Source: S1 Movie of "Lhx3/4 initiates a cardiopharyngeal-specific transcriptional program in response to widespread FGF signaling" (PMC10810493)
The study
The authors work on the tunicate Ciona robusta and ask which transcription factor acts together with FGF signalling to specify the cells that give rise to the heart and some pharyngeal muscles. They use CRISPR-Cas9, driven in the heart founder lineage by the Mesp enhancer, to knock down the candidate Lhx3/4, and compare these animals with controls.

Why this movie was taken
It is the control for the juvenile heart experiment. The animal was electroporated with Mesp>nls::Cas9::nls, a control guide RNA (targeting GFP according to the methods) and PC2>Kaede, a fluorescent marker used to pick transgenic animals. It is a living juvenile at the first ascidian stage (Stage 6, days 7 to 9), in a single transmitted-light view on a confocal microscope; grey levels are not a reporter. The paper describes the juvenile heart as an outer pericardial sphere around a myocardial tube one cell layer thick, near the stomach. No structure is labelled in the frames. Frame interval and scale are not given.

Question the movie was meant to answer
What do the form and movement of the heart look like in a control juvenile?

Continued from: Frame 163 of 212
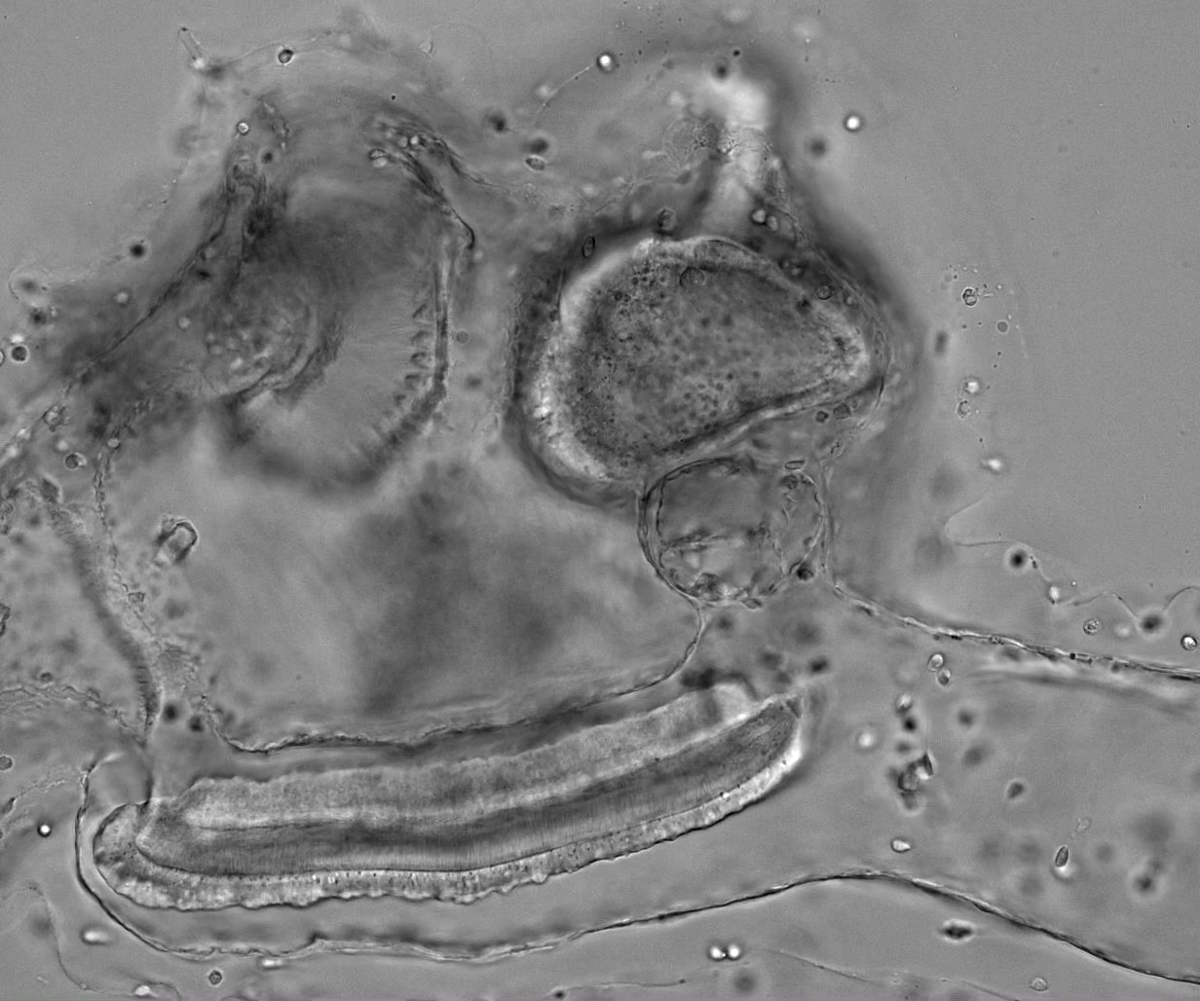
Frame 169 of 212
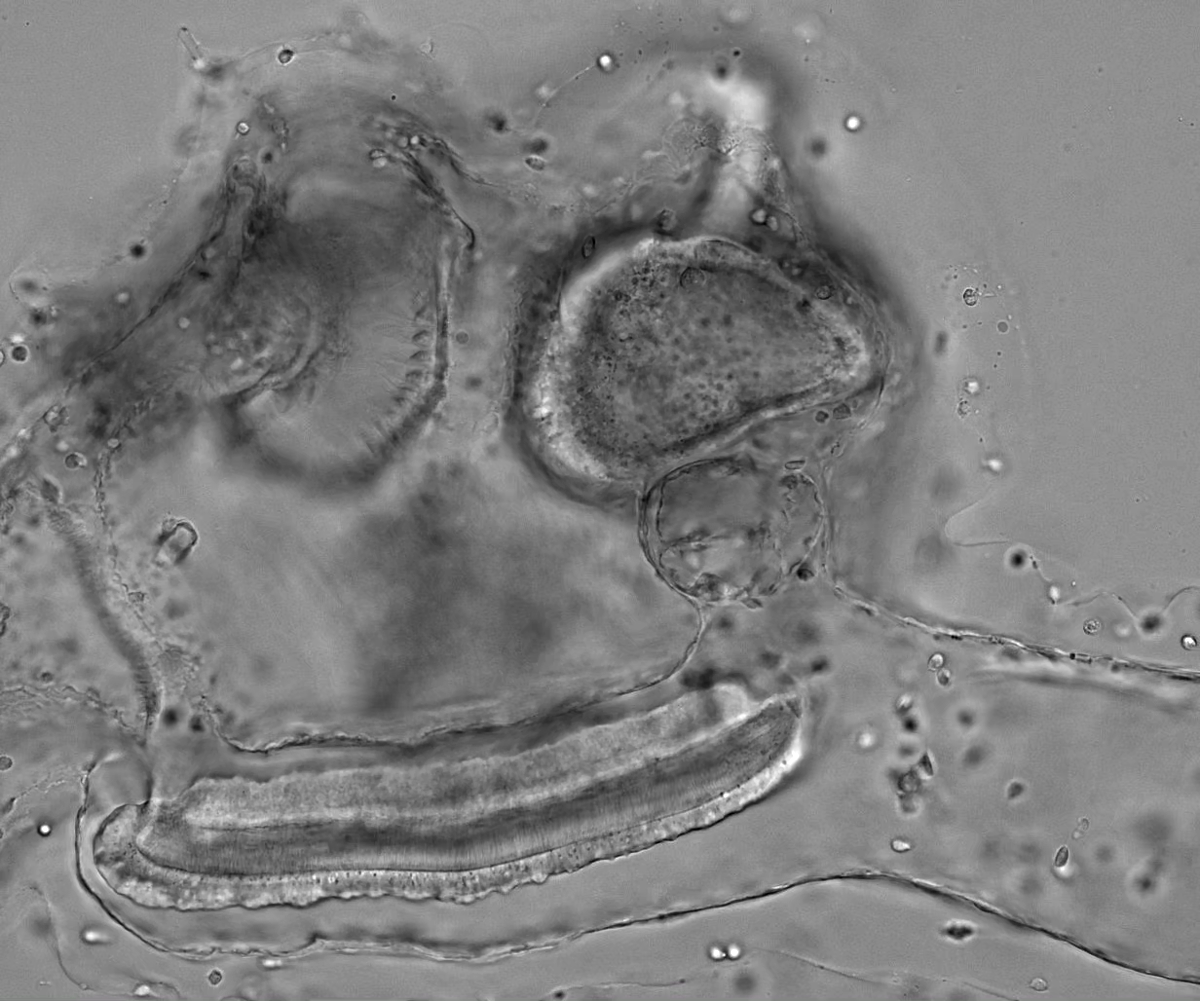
The gill-slit cilia keep beating while the heart rests. Along the slit's stomach-facing edge, the row of evenly spaced peaks re-forms with different positions and shapes from frame to frame, and tufts on the opposite edge splay and fold. This fits metachronal waves, in which neighbouring cilia beat slightly out of step. In other ascidians, such waves drive water from the pharynx through the slits, and nerves can arrest them; no arrest is seen here. The frames may sample the beat too sparsely to show wave direction.

The myocardium holds its open, folded shape and the pericardium its outline, so this short interval only lengthens the rest after the fourth beat. One cell in the cluster at the stalk base changes shape or turns while most neighbours stay put, which favours local crawling or tumbling over bulk blood flow.

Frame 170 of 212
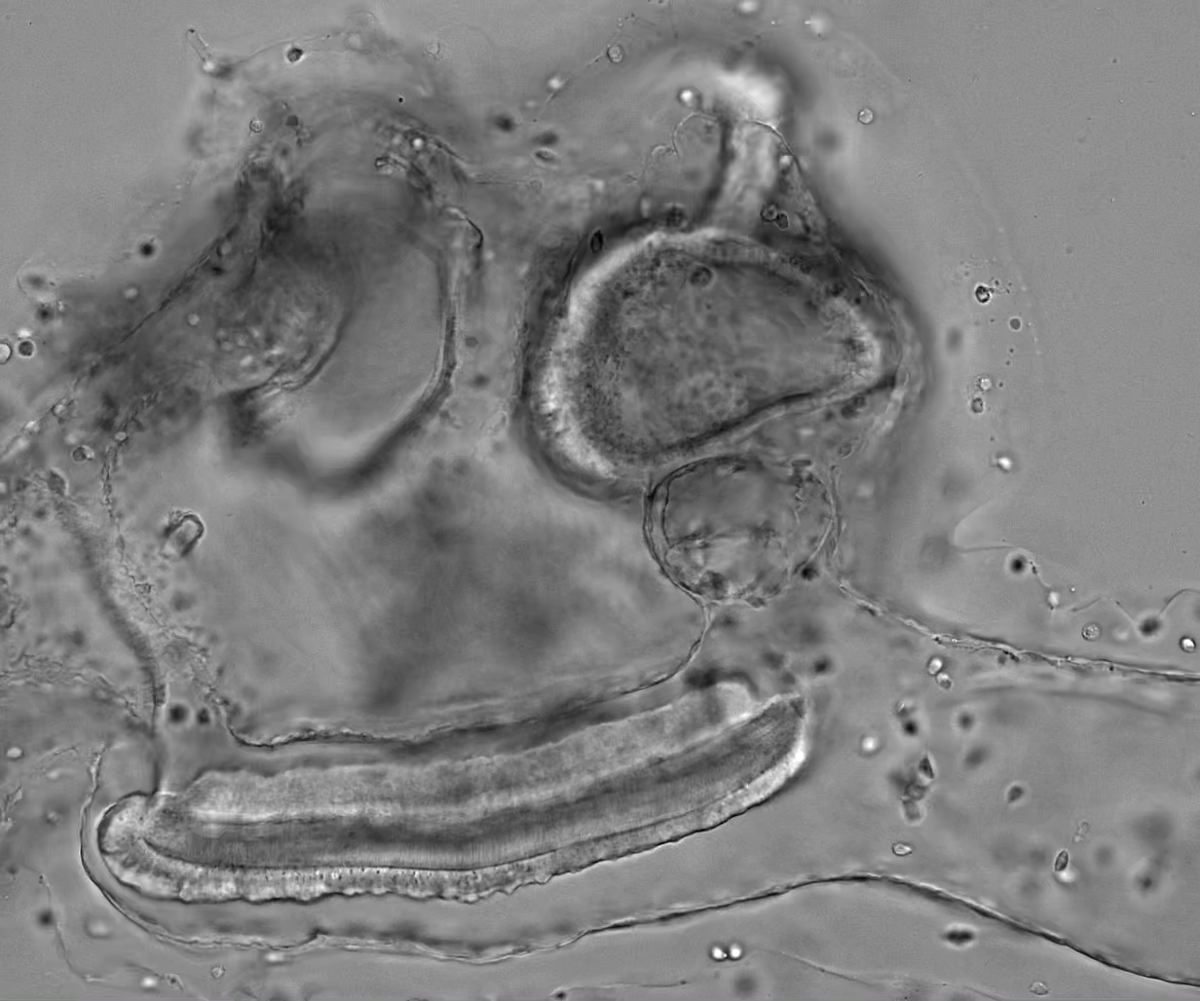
The juvenile's body shifts abruptly between these two frames. The stomach, heart, gill slit and surrounding tunic move together toward the stalk, farther than the endostyle, while the stalk and its cells shift only about half as far and sideways. This is therefore movement of the animal, probably the start of a body-wall contraction pulling on its attached base. In other work on Ciona, the longitudinal and atrial siphon muscles that could do this share their founder lineage with the heart, but no muscle can be identified here.

The heart is carried along passively. The myocardium keeps its main folds, and the slightly rounder pericardium could reflect compression or a new optical section, so this is not a beat.

The gill-slit cilia vanish from view, leaving a smooth edge. In other ascidians, nerves can stop these cilia when the animal is disturbed, alongside the siphon reflex [PMC13596531], but the stomach contents also change focus, so arrest remains only a possibility.

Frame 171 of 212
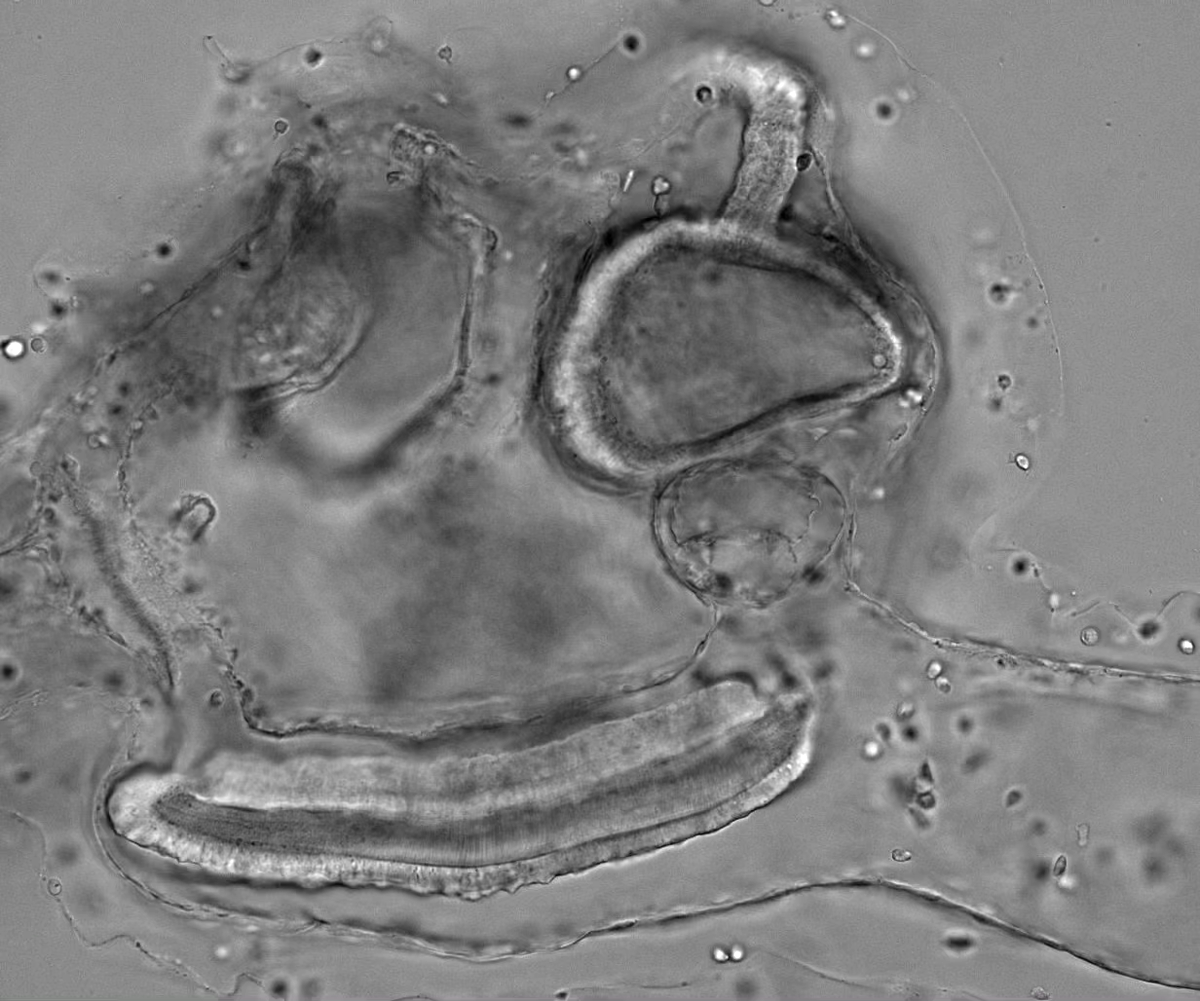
The animal keeps pulling toward its attached base, and the movement now reaches the front of the pharynx. The endostyle's front end shifts back and lifts while its rear end moves less, and the surrounding body wall follows. Stomach, heart and tunic move farther toward the stalk. The stalk does not shorten toward them: it and its cells swing sideways, by about half the stomach's shift, as if the stalk bends under the load. This strengthens the case for a body contraction, probably by longitudinal muscle, with the attached stalk as the anchor. The body also rolls or tilts: the gut tube leaving the stomach, probably the intestine, and the striated peripharyngeal band come into clearer focus.

The heart rides along with the stomach. Its inner folds now form a jagged ridge across the sac and the pericardium looks slightly wider. Squeezing or a new optical section could explain this. No part of the tube bunches and reopens in turn, as it did in each earlier beat, so I do not count it as a contraction.

The gill-slit edge stays smooth, without the row of ciliary peaks. Arrest remains possible, but the tilt could equally hide them.

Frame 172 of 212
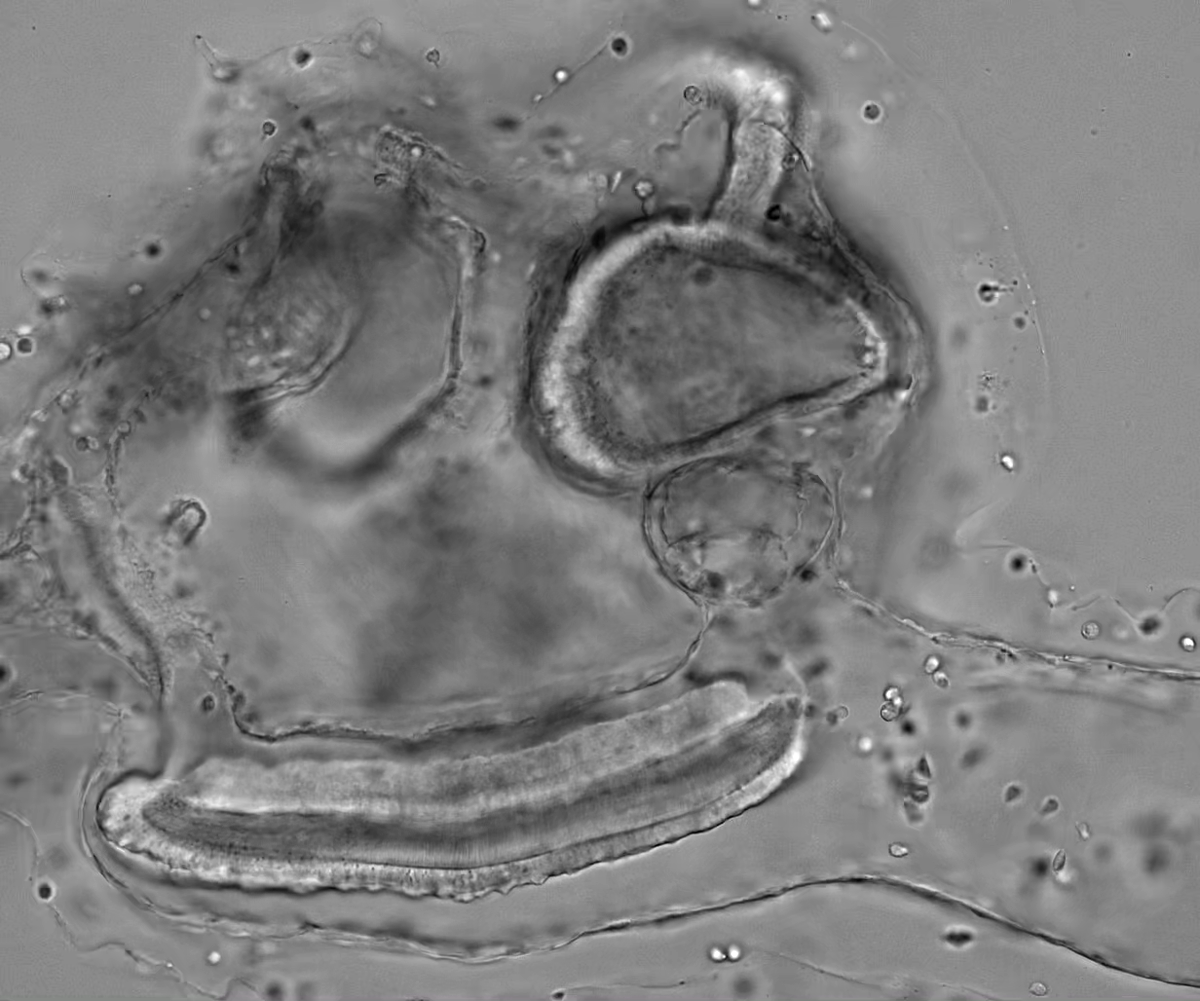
The animal starts to lengthen again: the pull toward the attached base reverses within one frame. Stomach, heart, gill slit, endostyle and surrounding tunic all move back away from the stalk together, and the stalk with its cells swings partway back from its sideways bend. This fits a body anchored by its stalk, with the contracting muscle probably letting go and the stretchy tunic and body fluid pushing the tissues back. The stomach's narrow end and the gut tube change focus, so the body is still tilting as it moves.

The heart is again a passenger. Its jagged inner ridge persists while the pericardium narrows slightly, so the extra width in the last frame probably came from squeezing or tilt. The ridge's persistence favours a new optical section over a beat, although a held contraction is not excluded.

The gill-slit edge still lacks ciliary peaks; because the tilt persists, this does not show arrest.

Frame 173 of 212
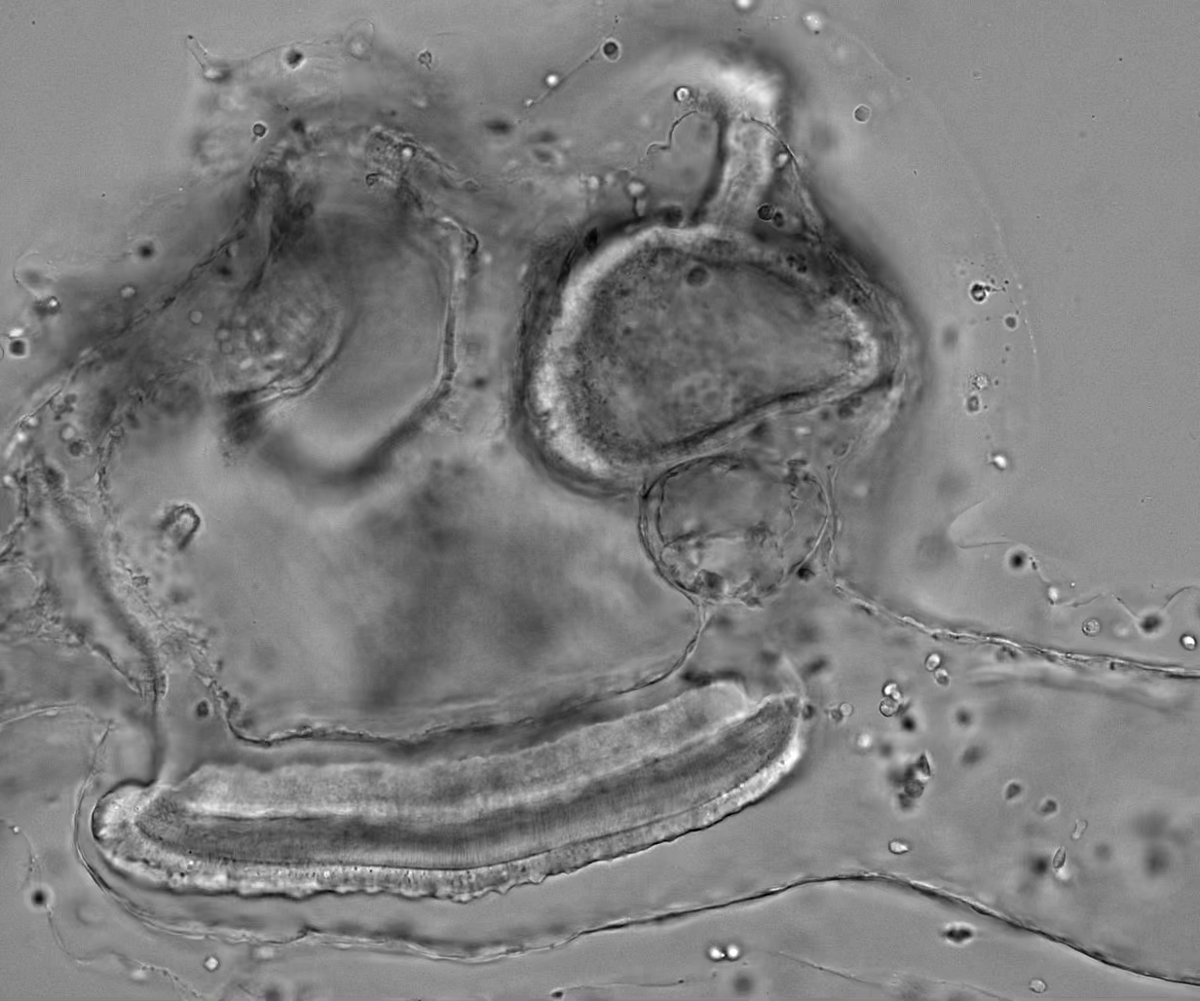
The juvenile keeps recovering from its contraction, swinging back around its attached base as well as lengthening. Stomach, intestine, gill slit and surrounding tunic move farther away from the stalk, the heart and the front of the endostyle somewhat less, and the endostyle's rear end and the stalk cells hardly at all. This gradient fits a body pivoting on an anchored stalk while its muscle relaxes, probably helped by elastic recoil of the tunic. The tilt is still changing: two dark cells beside the intestine and rounded bodies within the stomach outline come into clearer focus.

The heart is carried along without a visible beat. Its inner ridge and pericardial outline stay almost the same, so the ridge has now persisted while the body unloads. That further favours a new optical section through relaxed myocardium over a contraction, though a held contraction is not excluded.

The gill-slit edge still shows no ciliary peaks, but with the tilt unresolved, arrest cannot be judged.

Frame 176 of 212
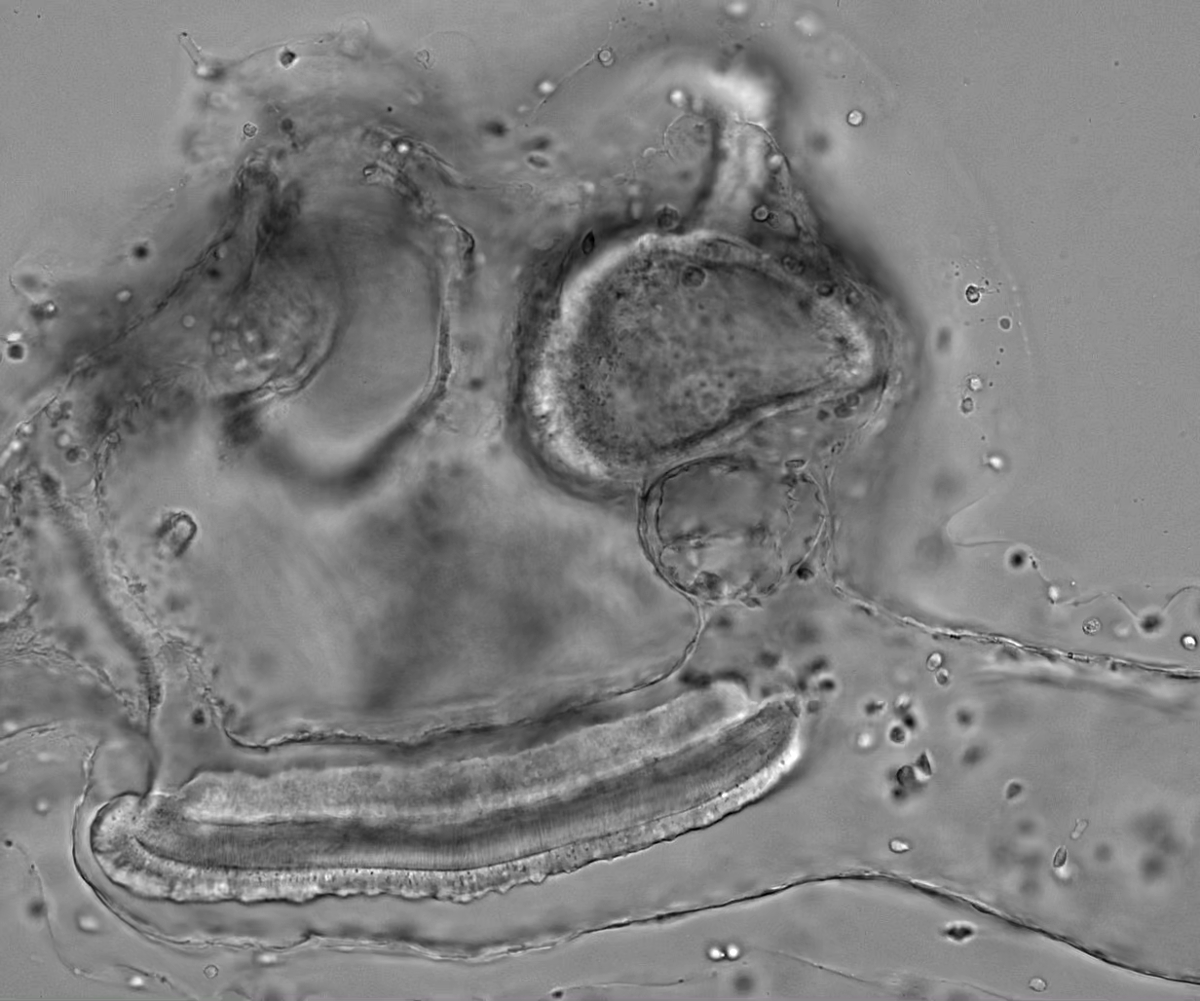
The body's recovery is slowing, but blood near the heart is now moving. The front of the endostyle settles back down and outward, undoing the lift seen during the contraction. The stomach creeps only slightly farther from the stalk, as expected of relaxed muscle and elastic tissue nearing their resting length.

A pair of cells, probably blood cells, leaves the stalk base and travels into the gap between heart and endostyle, speeding up over successive frames. Cells left in the cluster rearrange less, and those deeper in the stalk barely move. Such directed travel suggests local flow toward the body rather than the crawling I favoured earlier. The re-expanding body probably draws fluid in. A beat outside the focal plane could also do it, but the myocardium keeps its main folds and the pericardium its outline, so no contraction is visible, and this flow does not establish pumping direction.

The gill-slit edge remains without ciliary peaks, and the stomach contents are still changing focus, so arrest stays undecided.

